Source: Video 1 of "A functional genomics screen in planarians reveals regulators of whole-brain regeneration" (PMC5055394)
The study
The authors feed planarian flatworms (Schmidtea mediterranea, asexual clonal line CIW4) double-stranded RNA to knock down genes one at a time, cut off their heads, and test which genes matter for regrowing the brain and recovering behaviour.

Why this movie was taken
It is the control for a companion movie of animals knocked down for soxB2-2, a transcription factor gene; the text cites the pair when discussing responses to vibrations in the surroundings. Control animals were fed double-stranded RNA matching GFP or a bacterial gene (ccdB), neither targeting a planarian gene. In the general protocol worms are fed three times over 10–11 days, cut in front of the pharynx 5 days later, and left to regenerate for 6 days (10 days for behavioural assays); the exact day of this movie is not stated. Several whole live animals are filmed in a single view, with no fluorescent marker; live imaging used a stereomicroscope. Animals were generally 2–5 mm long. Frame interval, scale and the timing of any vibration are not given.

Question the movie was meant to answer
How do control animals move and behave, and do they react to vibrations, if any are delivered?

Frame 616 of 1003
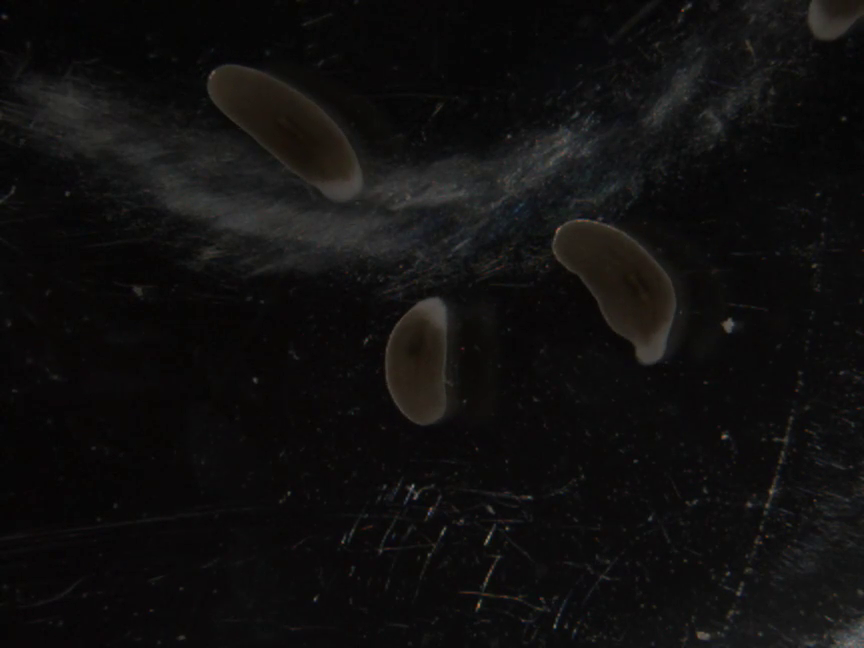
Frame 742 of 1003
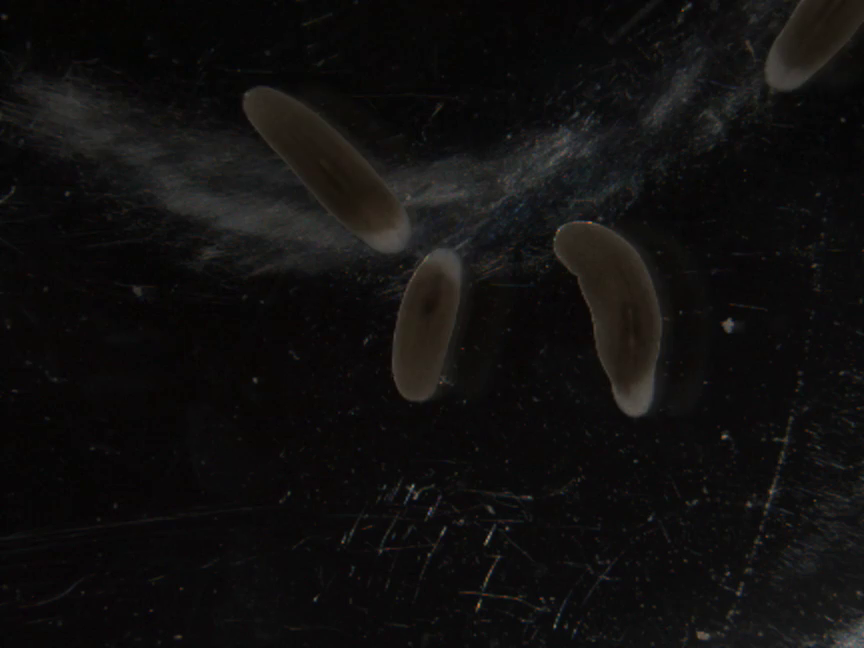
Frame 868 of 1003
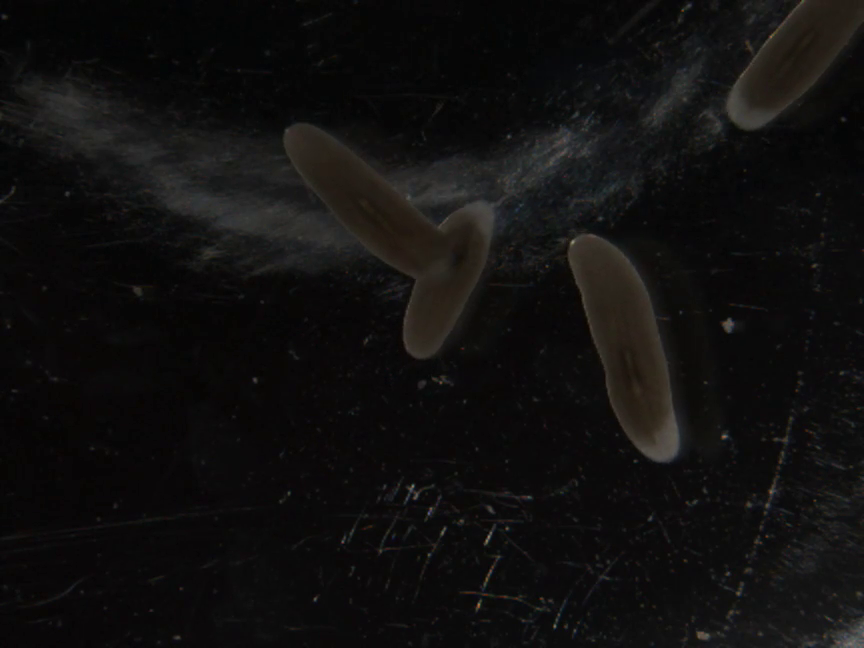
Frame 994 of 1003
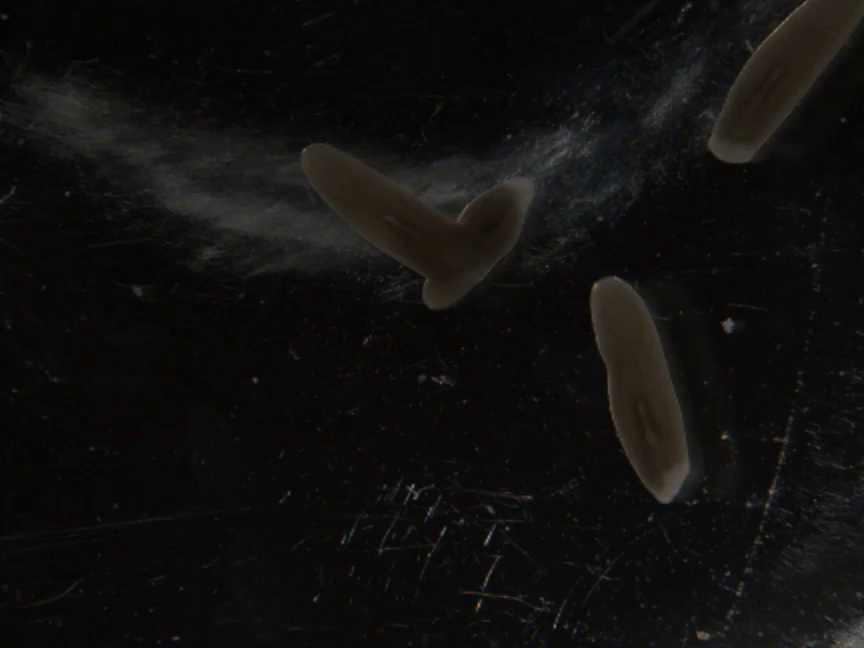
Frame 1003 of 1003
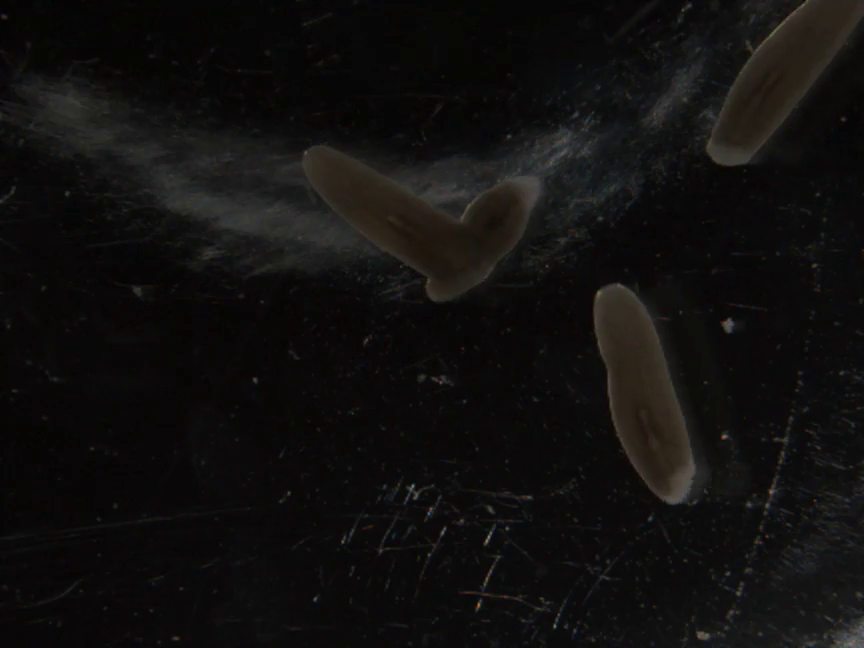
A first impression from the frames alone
A flank indentation seems fixed to the dish while the body flows past it. Seen: around 742-773 the neighbour has an indentation on its inner flank close behind the head. By 859-1003, after the worm has straightened, a one-sided waist is still present but lies at mid-trunk. By eye in the fixed close-up window it stays at nearly the same dish position, while the tail advances by several times more. The notch therefore moves tailward along the body at about the gliding speed. The notes treat bends as local muscle contractions belonging to the worm and do not describe this. Inference: the trunk may bend in a follow-the-leader way, each segment bending as it reaches the point where the head turned, either from a contraction wave passed back along the nerve cords or passively along a mucus track. A small obstacle or mucus lump at that spot could also cause it.

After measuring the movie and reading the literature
Worm's side notch stays put while body slides past
In one control flatworm, a shallow dent in one side stays at almost the same spot on the dish while the head, throat and pale new tissue slide past it; the cause is untested, and the same was not seen in two other turning clips.

What is untested comes first: the cause. One dent, in one worm, in one episode, stays at one place on the dish. The checks that would explain it (clean agar, the bare dish afterwards, many turns) cannot be run here, and the idea that each segment bends where the head turned came out against.

The movement itself is clear. The dish is still to about 0.1 px from frame 545. From 741 to 1003 the dent sits at y=371.5 +/- 4.8, x=604.7 +/- 1.4 px, in all 132 kept frames, about 33 of them clearly distinct. Head tip, pharynx and pale-tissue edge meanwhile advance 37-43 px per 100 frames, and the dent's place along the flank goes from 0.22 to about 0.6. A second dent near the tail, measured the same way, moves with the body at a constant fraction of 0.74, so the method can tell the two apart.

Several measurements narrow it. Before about 724-740 the neck dent travels with the head. On longer chords its depth is near zero or negative at 681, about 1 px at 741, and 3-4 px at 941, so one continuous feature is likely but not shown. It still drifts slightly backward in 741-861. A middle dent also holds its place, but the rear barely moves then. In 2 of 2 other turning clips a sharp dent was not dish-fixed.

The commonest explanation is gliding with little side slip. In its favour, the notched flank stays within about 2-6 px over y 340-440, and 3 of 4 clips keep the midline nearer its old track than rigid translation would. Against it, bends relax and the opposite flank moves 16 px. When the dent froze, the head was swinging to the other side, and later the midline is almost straight with the dent still there. I give this about even odds. A faint residue-like patch fixed to the dish touches the spot; no bright object is there, but clear mucus would not show. A backward-travelling contraction fits the motion with no independent support.

The paper cites the video only for vibration response; seven figures or supplements opened show no outline or path analysis. The nearest opened paper shows that planarians steer by body bending (PMC4245084); bodies following the head's path are described in C. elegans (PMC3391229). What is left is a single, well-measured example of modest interest.

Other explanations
1. Local dish feature (residue, mucus, scuff), about 30%. For: a faint patch that moves with the dish lies beside and partly under the worm, with the dent on or near its edge; the dent deepens with time; other turns elsewhere lack it. Against: no bright object at the spot beforehand (local maximum 14.7; nearby patches 13-40), and the worm glides over part of the haze. Clear mucus would be invisible. Not separable here.
2. Active contraction passed backwards at gliding speed, about 10%. For: fits the kinematics. Against: must match speed both while mostly the front advances (741-861) and while the whole body does (861-1003); no muscle or nerve readout; not repeated in other turns.
3. The neck dent fades and an unrelated waist forms nearby, about 10%. For: depth near zero or negative at 681 and about 1 px at 741. Against: a curvature minimum is found in every frame, largest step 6 px. Even then, the dent from about 780 onward is dish-fixed.
4. Drift, segmentation or repeated frames, under 1%: static scratches, body-bound control dent, about 33 distinct images.

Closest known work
Nearest opened: PMC4245084, shape modes of gliding flatworms; body bending correlates with turning rate and muscle plays a minor role in normal gliding. Same: bending steers gliding. Left as new: one flank dent fixed to the dish, n=1.
PMC3391229 (opened): C. elegans on agar without slip; curvature starts at the head, propagates back, and the body follows the head's path. Same geometry; differs: nematode, undulating midline, not a one-sided dent.
PMC4635015 (opened): planarians go basically straight while swaying the head; no outline analysis in the passages read.
PMC5450325 (opened): planarian rhabdites can be left as a slime trail and allow adhesion; bears on the mucus rival.
PMC11879593 (abstract only): local stimuli cause front turning, middle elongation, rear contraction.

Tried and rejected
Head-turn follow-the-leader: wrong side and place. First segmentations failed (interior below threshold; cast shadow on the right flank) and were replaced by brightness plus colour. Frames before about 641 were not used; contours break there. A fixed minimum in Video 2 frames 1300-1372 was discarded as a possible dish speck joined to the contour. The middle dent near y 315 was not counted as a repeat because the rear hardly moved. Searches for planarian path-following found no direct report.

